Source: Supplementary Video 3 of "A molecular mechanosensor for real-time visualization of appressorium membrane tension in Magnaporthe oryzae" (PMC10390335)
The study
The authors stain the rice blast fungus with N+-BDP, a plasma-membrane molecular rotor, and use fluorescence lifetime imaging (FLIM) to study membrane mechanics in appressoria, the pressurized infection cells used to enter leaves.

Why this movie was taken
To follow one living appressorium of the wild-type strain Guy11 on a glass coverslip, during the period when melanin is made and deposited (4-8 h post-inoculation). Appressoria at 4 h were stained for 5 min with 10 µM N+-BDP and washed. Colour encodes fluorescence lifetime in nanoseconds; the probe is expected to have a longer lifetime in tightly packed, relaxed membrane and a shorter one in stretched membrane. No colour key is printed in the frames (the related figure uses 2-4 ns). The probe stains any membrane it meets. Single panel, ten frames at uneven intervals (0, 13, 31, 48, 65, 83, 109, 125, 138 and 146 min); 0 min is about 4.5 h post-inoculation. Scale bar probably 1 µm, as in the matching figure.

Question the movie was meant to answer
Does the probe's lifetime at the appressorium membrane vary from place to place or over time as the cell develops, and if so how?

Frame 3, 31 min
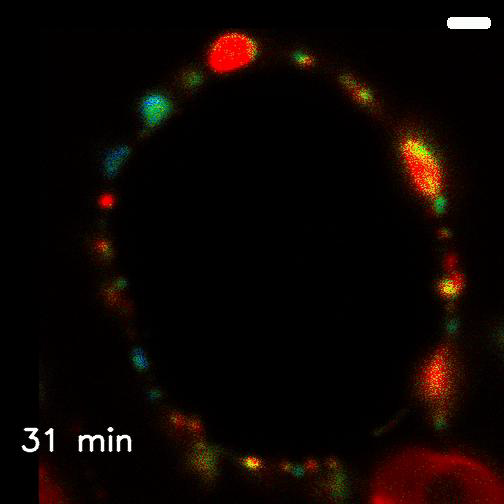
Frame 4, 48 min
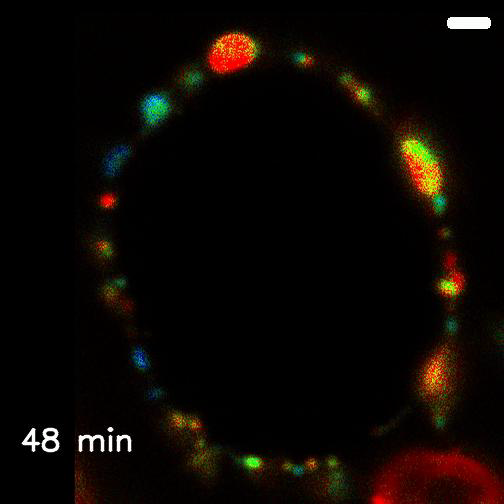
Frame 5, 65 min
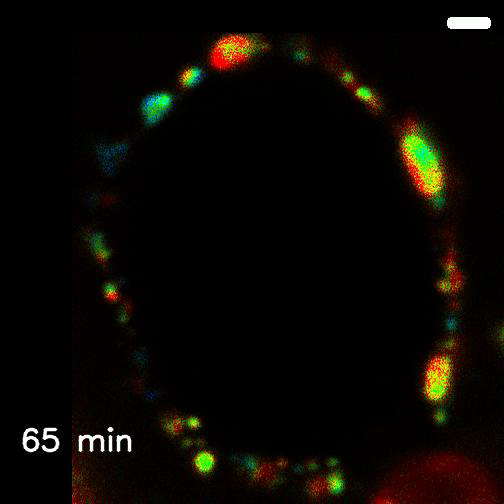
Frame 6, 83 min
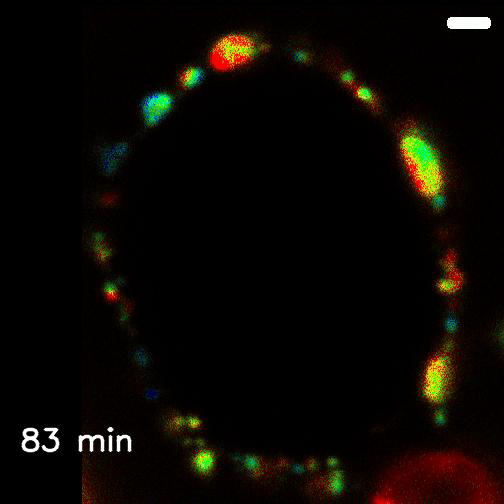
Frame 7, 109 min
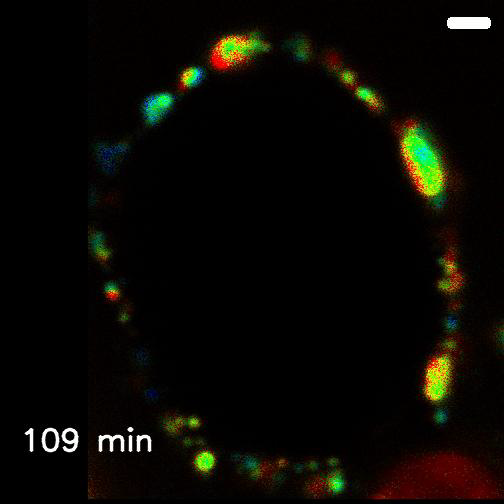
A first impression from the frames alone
Long-lifetime bodies shorten progressively while the short-lifetime cluster hardly moves, so the rim converges. Seen: from 31 min the long-lifetime bodies gain intermediate signal, strongly by 65-109 min, and do not return. The short-lifetime cluster opposite changes little. The shift survives comparison of like sections (48 with 125 min; 65, 109 and 146 min). Established: turgor pressure acts equally over the membrane, and the probe's authors read shorter lifetime as higher tension. Inference: the direction fits rising tension during melanization. A response that depends on each body's starting lifetime fits better with slow equilibration of dye or lipids, with separate compartments, or with short-lifetime membrane already near the probe's limit. One cell without a control cannot separate these.

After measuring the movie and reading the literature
Rim bodies change probe signal unequally in one cell
In one maturing rice blast infection cell, 14 of 19 dye-filled bodies around the edge moved to shorter probe lifetimes between 48 and 125 minutes while 5 did not; the cause is untested, but other cells in the paper show similar beads outside the cell edge, where they could not report its membrane tension.

What could not be tested comes first. There is no wall or membrane marker, no raw decay per body, no fixed control and only one cell over time. The cause of the drift is therefore inferred, and none of the 19 bodies in this movie could be placed inside or outside the wall.

A rice blast appressorium turns black with melanin as it builds pressure. The authors read a falling rotor lifetime as rising membrane tension. The first reader noticed that long-lifetime bodies shorten while a short-lifetime cluster stays put.

The unequal drift is there. My whole-rim average, through the published colour key, falls 3.77 to 3.36 ns, tracking the authors' fitted 3.94 to 3.31. Focus alternates between two sections, so I compared like with like. From 48 to 125 min, 14 of 19 bodies fall by at least 0.10 ns and 5 do not. The flank patches and rim vesicle fall 0.25-0.29; the three shortest bodies change by 0.05 or less.

The tidy rule fails. Drop is unrelated to starting lifetime, spread narrows only from 0.50 to 0.46, and intermediate bodies fall most. The stable cluster is not a firm reference: from 31 to 125 min two of its three bodies fall by 0.13 and 0.21 ns. In the other section only 8 of 15 bodies fall, one short body more than the lower patch. The scale clips at 4 ns.

Companion images raise a more basic question. One 4 h cell averages 3.76 ns, yet beads of 2.4-3.9 ns surround it near the glass; about half of the 13-15 stand clearly off its edge. One 7.5 h cell has two blue balls clear of the ring. In one tricyclazole image beads sit outside a continuous stained membrane. Here the interior is black in all ten frames while a neighbour is stained. I infer that many bodies in this cell may be deposits outside the wall.

Evidence also runs the other way. The upper patch is much larger than the 4 h beads, some mature cells show a continuous rim, and glycerol lengthens mean lifetime. Tension may contribute, as may dye crowding or aggregation, a documented concern.

The mean decline is in the paper, the nearest known work. New here are the per-body counts and an untested location for the bodies; I found neither in the figures and passages opened or in my searches. Several figures of other conditions stayed unopened. A wall stain with a membrane marker would settle it.

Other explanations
Dye or lipid equilibration, crowding or aggregation in the bodies, wherever they lie: about 50%, overlapping the best explanation. For: gradual, plateauing, regional change; the vesicle goes from hollow ring to filled. PMC7441180 warns that loading and internalised dye alter BODIPY lifetimes. Against: upper-patch brightness nearly flat, 449 to 415 (0-125 min), so no strong quenching, though brightness is display-scaled.

Rising membrane tension (authors), about 25%. For: direction, timing, most bodies fall (14 of 19), the glycerol response and melanin-deficient cells. The stable bodies are less stable over 31-125 min, which leaves more room for a shared change. Against: 5 of 19 bodies do not fall from 48 to 125 min, and heterogeneity exists at 0 min. Authors propose uneven wall anchoring.

Photodamage or bleaching, about 10%. No fixed control; the neighbour and one rim spot stay red, but the 4 ns clip could hide a fall.

Focus change as main cause, under 10%: it alters small bodies, yet like sections keep the drop.

Probe near its physical lower limit in the short cluster, about 15%, untested. Only the display floor is excluded (0-3% of signal at 2.0 ns), and a fall of 0.13-0.21 ns in two short bodies from 31 to 125 min argues against a hard limit.

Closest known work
Nearest: PMC10390335 (opened, source). Same movie and mean decline, read as one membrane under rising tension. Left as new: the per-body measurement (14 of 19 fall, 5 do not, no dependence on starting lifetime) and the untested suggestion that the bodies lie outside the wall.
PMC7441180 (opened, passages): BODIPY rotor lifetimes depend on loading, internalised dye left out because of likely aggregation. Differs: stem cells.
PMC8179291 (opened, passages): rotor response to tension depends on lipid composition. Differs: thiophene dye, model vesicles.
PMC11852555 (listing only, not opened): BODIPY rotors in tobacco cells under osmotic adaptation.
Searches found no paper on dye-loaded bodies outside an appressorium wall as the source of this signal.

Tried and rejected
Rejected: dependence on starting lifetime (Spearman about 0); strong convergence (SD 0.50 to 0.46); focus change as sole cause; display floor for the short cluster. Weakened: the short cluster as a fixed reference, since two of three bodies fall 0.13-0.21 ns from 31 to 125 min, and only 8 of 15 bodies fall from 65 to 146 min. A first 65-to-146 min spread was contaminated by absent bodies scored zero and was redone with them masked. A radial profile of Video 1 gave only a weak bead shoulder; beads were then detected singly, and only about half stand clearly off the cell. Not testable: lifetimes above 4 ns, raw decays, replicates, bleaching dose.

